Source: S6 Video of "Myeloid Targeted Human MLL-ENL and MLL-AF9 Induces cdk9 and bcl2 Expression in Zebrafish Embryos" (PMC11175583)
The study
The authors express human leukaemia fusion genes, MLL-ENL or MLL-AF9, in the myeloid lineage of zebrafish embryos using the lyz promoter, and examine what this does to myeloid cells. Embryos are injected at the one-cell stage with the construct and transposase mRNA, so they are transient transgenics.

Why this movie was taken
It shows the injected condition, lyz:MLL-AF9, at 48 hpf; a companion movie shows a control embryo. The embryo comes from a spi1b:GFP line (Gal4/UAS:EGFP), in which GFP (shown here in grey) marks spi1b-positive cells, that is, myeloid progenitors and macrophages. GFP does not itself report the fusion gene. The view is of the yolk of a live embryo, by laser scanning confocal, single panel, one image every 30 s for 10 min (21 frames). Anterior is to the left in the paper's stills from this movie. No clock or scale bar is printed; the scale, and whether frames are single planes or projections, are not stated.

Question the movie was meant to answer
How do spi1b:GFP-positive cells on the yolk behave over ten minutes, in shape and in position, in an embryo injected with lyz:MLL-AF9?

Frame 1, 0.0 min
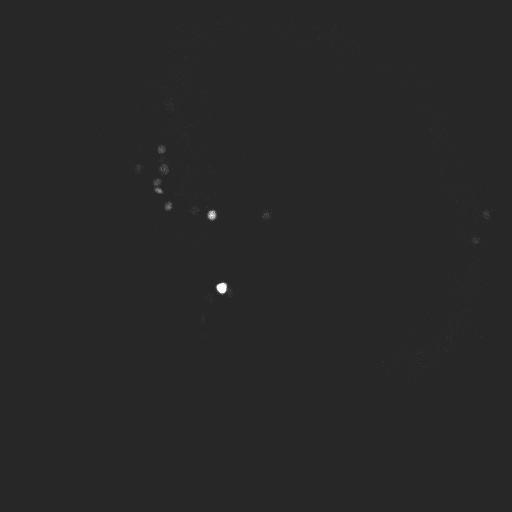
Myeloid cells on the yolk of a 48 hpf zebrafish embryo are the system here. In normal zebrafish, primitive myeloid progenitors arise in anterior lateral mesoderm, switch on the transcription factor Spi1b (Pu.1) and scatter as single cells over the yolk [PMC3281886]. Many mature there into macrophages, which crawl by actin-driven protrusion, patrol and engulf debris before entering tissues. MLL-AF9 fuses a chromatin-binding part of MLL to a partner that recruits elongation factors and DOT1L, which in leukaemia keeps progenitor genes active. The movie asks how the cells move and change shape when the lyz promoter drives this fusion. Injected embryos are usually mosaic, and GFP cannot show which cells carry it.

About twelve spi1b:GFP-positive cells are detectable now, most in a loose arc over the anterior yolk, with two faint ones at the far, posterior side. Nearly all are compact and rounded, without visible protrusions; the brightest is slightly angular, and one in the arc is somewhat elongated. Rounding could mean immature, resting, loosely attached or circulating cells, and thin processes on dim cells may go undetected. The wide brightness range probably combines reporter variegation, spi1b activity and depth. One frame cannot reveal motility or an effect of the fusion.

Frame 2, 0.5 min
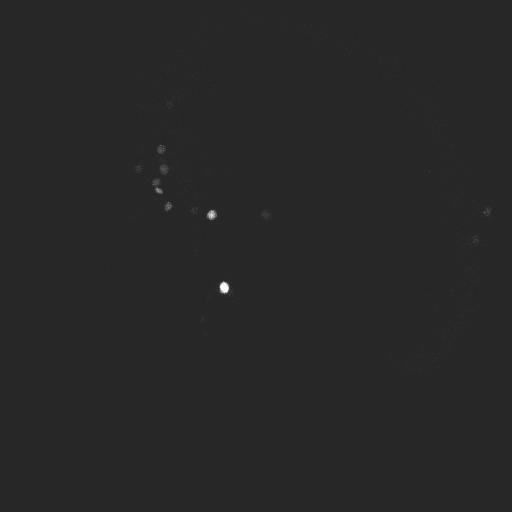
The brightest spi1b:GFP-positive cell is the only one clearly active over these 30 s. Its body moves posteriorly by about a quarter of its diameter and changes from angular to a narrower oval. Its anterior edge pulls in more than its posterior edge advances, so part of the shift is retraction. A small, dimmer lobe remains on the anterior side, perhaps a thin trailing part or a weak protrusion. Crawling leukocytes couple actin-driven extension at the front to myosin-driven contraction at the rear, which probably explains this remodelling, but one step cannot separate directed migration from shape change in place.

The cells of the anterior arc hold position and shape, including the elongated one, so embryo drift does not explain the bright cell's shift. Staying put also argues against these cells flowing freely in the circulation; they are more likely attached or lodged. Whether any of them carries MLL-AF9 remains unknown.

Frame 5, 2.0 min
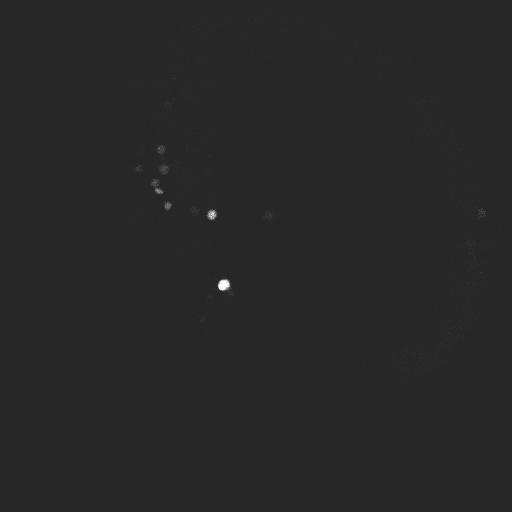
The brightest myeloid cell keeps remodelling but does not continue posteriorly, so its earlier shift was not the start of a sustained run. Its oval body bulges anteriorly, lengthens again, then becomes compact and slightly bilobed, with only about a quarter-diameter net shift, across the anterior-posterior axis and toward the arc. A faint extension persists on the posterior side facing away from the arc. It could be a thin protrusion or an uncleared tail. Changing lobes with little travel suggest actomyosin-driven probing, though blebbing or rolling is also possible.

Other cells move more simply. The upper far-posterior cell shifts anteriorly by over half a diameter, and the dim cell posterior to the arc shifts slightly posteriorly. The second far-posterior cell fades almost from view, perhaps by thinning or leaving focus. Most arc cells stay rounded and in place, so whole-embryo drift is unlikely, though local yolk movement could still carry the posterior cell. Motility is uneven, and GFP cannot link that to MLL-AF9.

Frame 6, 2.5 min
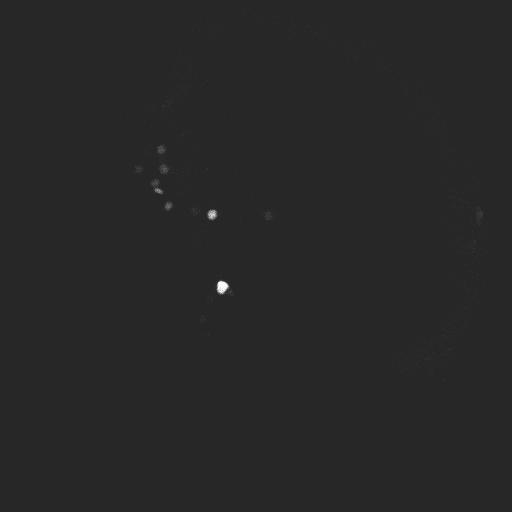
The brightest myeloid cell partly reverses its last displacement. Its body shifts about a quarter-diameter away from the arc and slightly anteriorly, so the cell is still wavering around one spot rather than migrating. Its two lobes merge into a wedge: the side facing away from the arc pushes out, the side toward the arc draws in, and a blunt corner points posteriorly. Extension on one side with withdrawal on the other fits a cell that redistributes actin protrusion and myosin contraction without settling on a stable front, though rolling could look similar.

The faint posterior signal stays almost where it was while the body moves, and now looks separated from it by a dark gap. That probably makes it an anchored thin process or a separate dim object rather than a freely moving tail.

The arc cells keep their places and outlines, including the elongated one, so drift does not explain the reversal. The far-posterior cell looks narrower and fainter, but its signal is too weak to call this a shape change.

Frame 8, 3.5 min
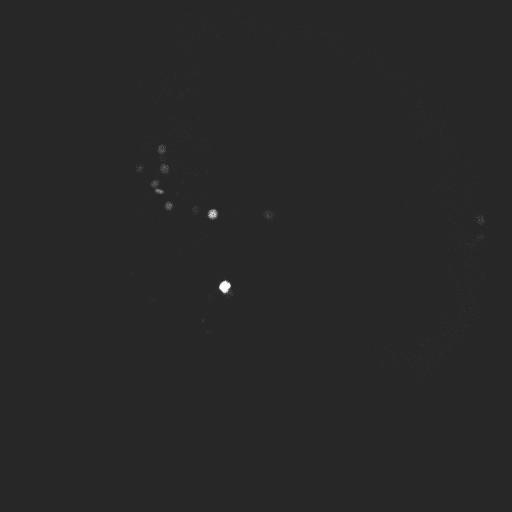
The brightest myeloid cell returns to a small posterior shift, moving about a quarter of its diameter in two similar half-minute steps. Its shape turns over faster than its position. The posterior-pointing wedge first flattens posteriorly and tapers anteriorly, then becomes diamond-shaped with a shallow posterior notch. Shape change without sustained travel fits local actin-driven protrusion and cortical contraction without a stable leading edge, although rotation could contribute.

The faint posterior signal stays close to its earlier place as the body approaches and the dark gap narrows. That fits an anchored process being drawn into or reached by the cell, but also an independent neighbouring object.

The upper far-posterior cell shifts steadily by about half a diameter toward its faint partner, which is again detectable, so the partner's fading was probably loss of signal or focus rather than departure. Crawling and local yolk movement both remain possible. The anterior arc cells stay nearly fixed, mostly round, showing that active remodelling is still confined to few cells.

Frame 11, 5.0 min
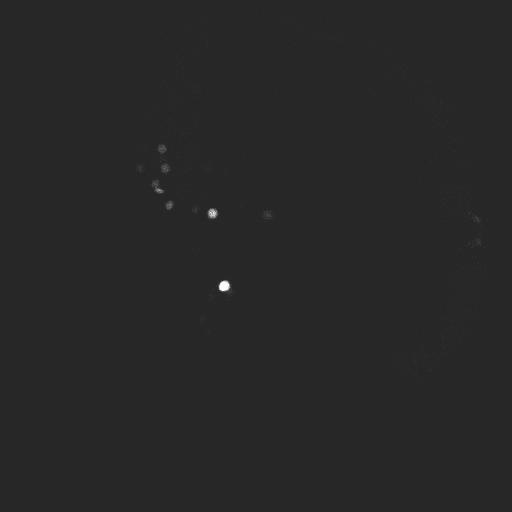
The brightest myeloid cell withdraws its corners and rounds up without going anywhere, ending within about a tenth of a diameter of its 3.5 min position. The diamond first becomes compact, then stretches into a bilobed oval along the anterior-posterior axis, and within the last 30 s becomes nearly circular. Such fast rounding probably reflects cortical actomyosin tension outweighing protrusion, although rotation of a lobed cell could contribute. Mitotic rounding is not supported by so brief a change. The faint posterior signal stays near its place beside the smooth body, so neither process nor neighbour is settled.

The two far-posterior cells, which had been converging, move apart again: the upper one turns back after 4.0 min and looks narrower, while its partner shifts away by roughly half a diameter. Their differing paths argue against shared drift, though their signal is weak. The arc cells hold position, with outline changes too small to interpret.

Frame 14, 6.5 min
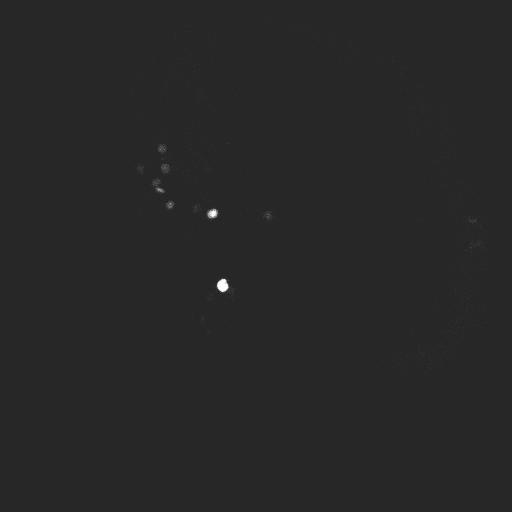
The brightest myeloid cell leaves its rounded state within 30 s, so the rounding was a pause in remodelling and not entry into mitosis. It first bulges posteriorly, then becomes three-lobed, and by 6.5 min is an oval across the anterior-posterior axis with a blunt knob toward the arc. Its body ends only about 0.15 diameter anterior of its 5.0 min position. Smooth, short-lived lobes on changing sides could be blebs, in which cortical contraction pushes membrane outward, or broad actin-driven pseudopods; without an actin or membrane marker they cannot be told apart. Either way, no lobe becomes a lasting front.

The very faint posterior signal does not follow the body anteriorly, which slightly favours an anchored process or separate object.

The upper far-posterior cell shifts anteriorly by about 0.4 diameter, mostly in the last 30 s, while its partner shifts across the anterior-posterior axis, away from it. Their different directions do not fit one shared yolk movement there, although both signals are weak. The arc cells hold position; its brightest member becomes about 30% brighter over the last minute, which could be focus or compaction.

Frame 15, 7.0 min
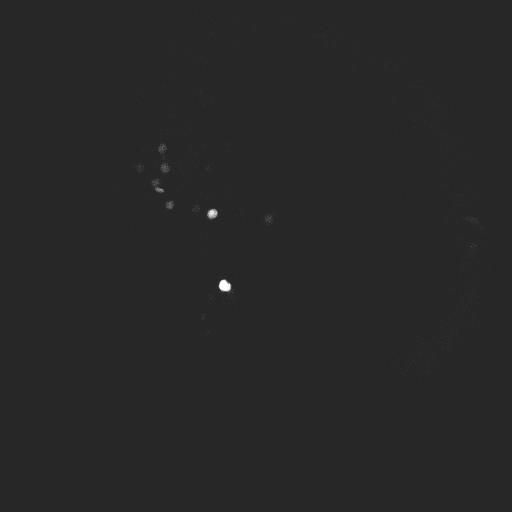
The brightest myeloid cell shifts its bulging to the posterior side, moving its body posteriorly by about 0.15-0.2 diameter and roughly cancelling its recent anterior shift. The knob toward the arc broadens into the main body while a new rounded lobe appears posteriorly, set off by a sharp notch; the anterior edge draws in by a similar amount. A lobe forming within 30 s behind a notch slightly favours blebbing, or a blunt pseudopod, over simple rotation, but the movie has no marker to decide. The cell still probes in place.

The dim cell posterior to the arc now moves by nearly half a diameter, across the anterior-posterior axis toward the bright cell's side. Since the arc cells stay put, this is crawling or local yolk movement, not whole-embryo drift. The arc's brightest member dims only slightly and stays about a fifth brighter than in the first minutes, while its neighbours do not brighten; a lasting change in its depth or compaction is more likely than a fast change in spi1b output. The upper far-posterior cell stops moving anteriorly, giving no evidence of sustained yolk flow there.

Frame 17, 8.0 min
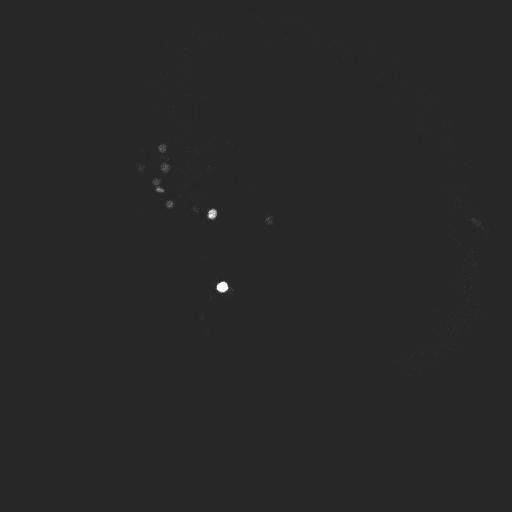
The brightest myeloid cell takes back its posterior lobe within 30 s, so the lobe lasted under a minute. That lifetime suits a bleb, which in other cells is typically pulled back by the rebuilt actomyosin cortex within a minute or two, but a failed pseudopod is also possible. The cell becomes a smooth oval across the anterior-posterior axis, then by 8.0 min a compact, faintly angular round body. It shifts about 0.2 diameter anteriorly and slightly away from the arc, undoing its last posterior move. As it withdraws, the faint posterior signal is again separate beside it, supporting an anchored process or independent object over a tail that follows the body.

The upper far-posterior cell moves posteriorly by roughly half a diameter and looks more slanted, while its partner fades from view; crawling, yolk movement and focus remain possible. The dim cell posterior to the arc has nearly stopped, and the arc cells hold position. Internal mottling in these dim cells is too unstable to interpret.

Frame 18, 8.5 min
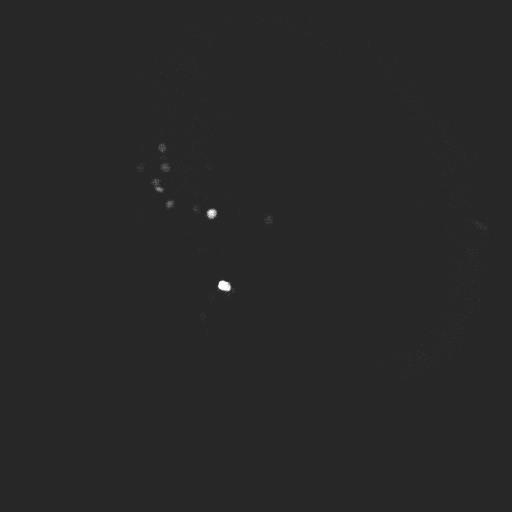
The brightest myeloid cell pushes out again from its compact state, so the rounding at 8.0 min was another brief pause. It stretches into a blunt, faintly two-lobed oval, with its long axis running from the anterior, arc-facing side to the posterior side facing away from the arc. The posterior edge advances more than the anterior edge withdraws, so this step is mainly extension and the body's centre moves only about 0.15-0.2 diameter posteriorly. Bulging has now returned to the posterior side soon after the last lobe there was withdrawn. That could mean a locally weak cortex that blebs repeatedly, or a short-lived bias in actin-driven protrusion; one recurrence cannot show stable polarity.

The new bulge reaches toward the faint posterior signal, which stays in place, again fitting an anchored process or a separate object.

The upper far-posterior cell makes the larger move: it travels over half a diameter posteriorly in these 30 s, its third posterior step in a row, while stretched along the same slanted line. Elongation along the path suggests polarised crawling, in which one end leads and the other follows, more than passive wobble, although the cell is very dim. The arc cells hold position, and their small outline changes are within earlier flicker.

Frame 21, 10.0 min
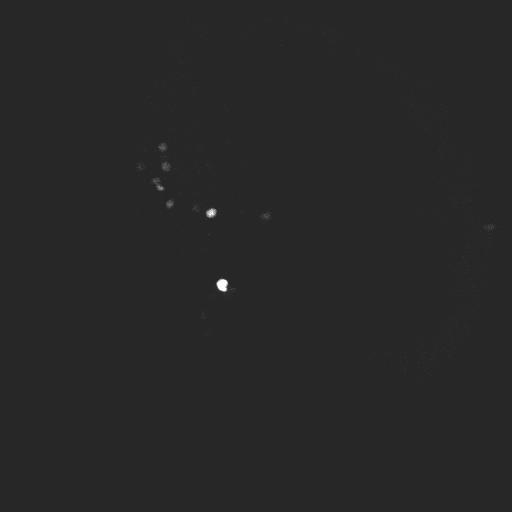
The brightest myeloid cell ends the movie as it has behaved throughout, remodelling without travelling. Its posterior bulge is lost within 30 s as the cell lengthens across the anterior-posterior axis. It then becomes bilobed and finally rounded, with a notch on its posterior side. Its body shifts about 0.2 diameter anteriorly, mostly in the last step. The faint signal beside the notch looks drawn out in the last frame, but it is too weak for its outline to tell a retraction fibre from a separate object.

The far-posterior cell keeps going posteriorly by nearly a diameter, completing an almost straight run of nearly two diameters since 7.0 min. It is stretched along its path for much of the run and more compact at the end. A sustained direction makes this the best candidate for real crawling, though its signal is weak. The dim cell posterior to the arc moves about 0.4 diameter in the last 30 s, anteriorly and back across the axis, partly reversing its 7.0 min move; the two paths do not fit one shared yolk flow.

The arc cells stay rounded and keep their spacing while creeping together by about a third of a cell diameter since the start, so that creep is drift. Motility is thus uneven over ten minutes, but neither activity nor stillness can be attributed to MLL-AF9 without the control and a fusion marker.

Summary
Spi1b-positive myeloid cells, progenitors and macrophages, normally scatter over the yolk and can crawl using actin protrusion and myosin contraction. About twelve are detectable here, and they behave unequally. The brightest cell remodels continually but stays near one spot. It is angular at 0 min, a wedge at 2.5 min, nearly circular at 5.0 min, three-lobed at 6.0 min, compact at 8.0 min and notched at 10.0 min. Its posterior lobe at 7.0 min is withdrawn within 30 s, so bulges do not become a lasting front. Its body ends about a quarter of a diameter from its start, and the arc cells share most of that, so its own net travel is only about a tenth of a diameter. The arc cells stay mostly rounded and keep their spacing; the brightest of them becomes about a fifth brighter from 6.0 min without its neighbours doing so. The dim cell posterior to the arc moves out by about half a diameter at 7.0–7.5 min and comes most of the way back at 10.0 min. The upper far-posterior cell is the real traveller: it wanders in several directions, then runs posteriorly by nearly two of its diameters between 7.0 and 10.0 min. Its signal is weak.

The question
The movie answers this for one embryo. Most spi1b:GFP-positive cells stay rounded and nearly fixed for ten minutes, so that the same cells are recognisable in every frame. The brightest cell changes shape within 30 s steps but goes almost nowhere (0, 2.5, 5.0, 8.0, 10.0 min). Only the upper far-posterior cell makes a sustained run (7.0, 8.5, 9.0, 10.0 min), and the dim cell posterior to the arc goes out and back. The companion control looks very different: dozens of GFP-positive cells lie over the yolk, and their pattern is replaced from each frame to the next, so no cell can be followed. If the control has the same 30 s interval, such turnover is probably cells carried by blood flow over the yolk rather than crawling, since zebrafish macrophages in the trunk crawl at only about 2 µm per minute [PMC8115330]. The contrast is therefore between cells that are moving through and cells that stay put. It fits retention or lost motility after lyz:MLL-AF9 injection, but one embryo of each kind, possible differences in blood flow, depth or mounting, and no fusion marker leave the cause open.

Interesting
1. The brightest cell's lobes appear and withdraw within about a minute (7.0–8.0 min). In other cells blebs are retracted over 1–2 min [PMC4632591], so they could be blebs or unstable pseudopods, which would mean protrusion without stable polarity. The shape changes are clear; the mechanism is uncertain. Faster imaging with Lifeact and a membrane marker, plus myosin or Arp2/3 inhibition, could separate them.

2. Cells that stay put where control cells are replaced may have been arrested, either by stickier adhesion to the yolk surface or vessel wall, or because blood flow over this yolk is weak. The difference in turnover is clear; the reason is a guess. Imaging blood flow and GFP-positive cells in the same embryos, with a tagged MLL-AF9 to mark expressing cells, would tell arrest from absent flow.

3. One cell at the posterior yolk runs steadily for about three minutes, stretched along its path for much of it, while most others are still. It might be a mature macrophage, or a cell without the fusion in a mosaic embryo. Confidence is low, because it is a single dim cell. Co-imaging mpeg1 and a tagged MLL-AF9 across many embryos and controls would relate maturity and fusion expression to motility.

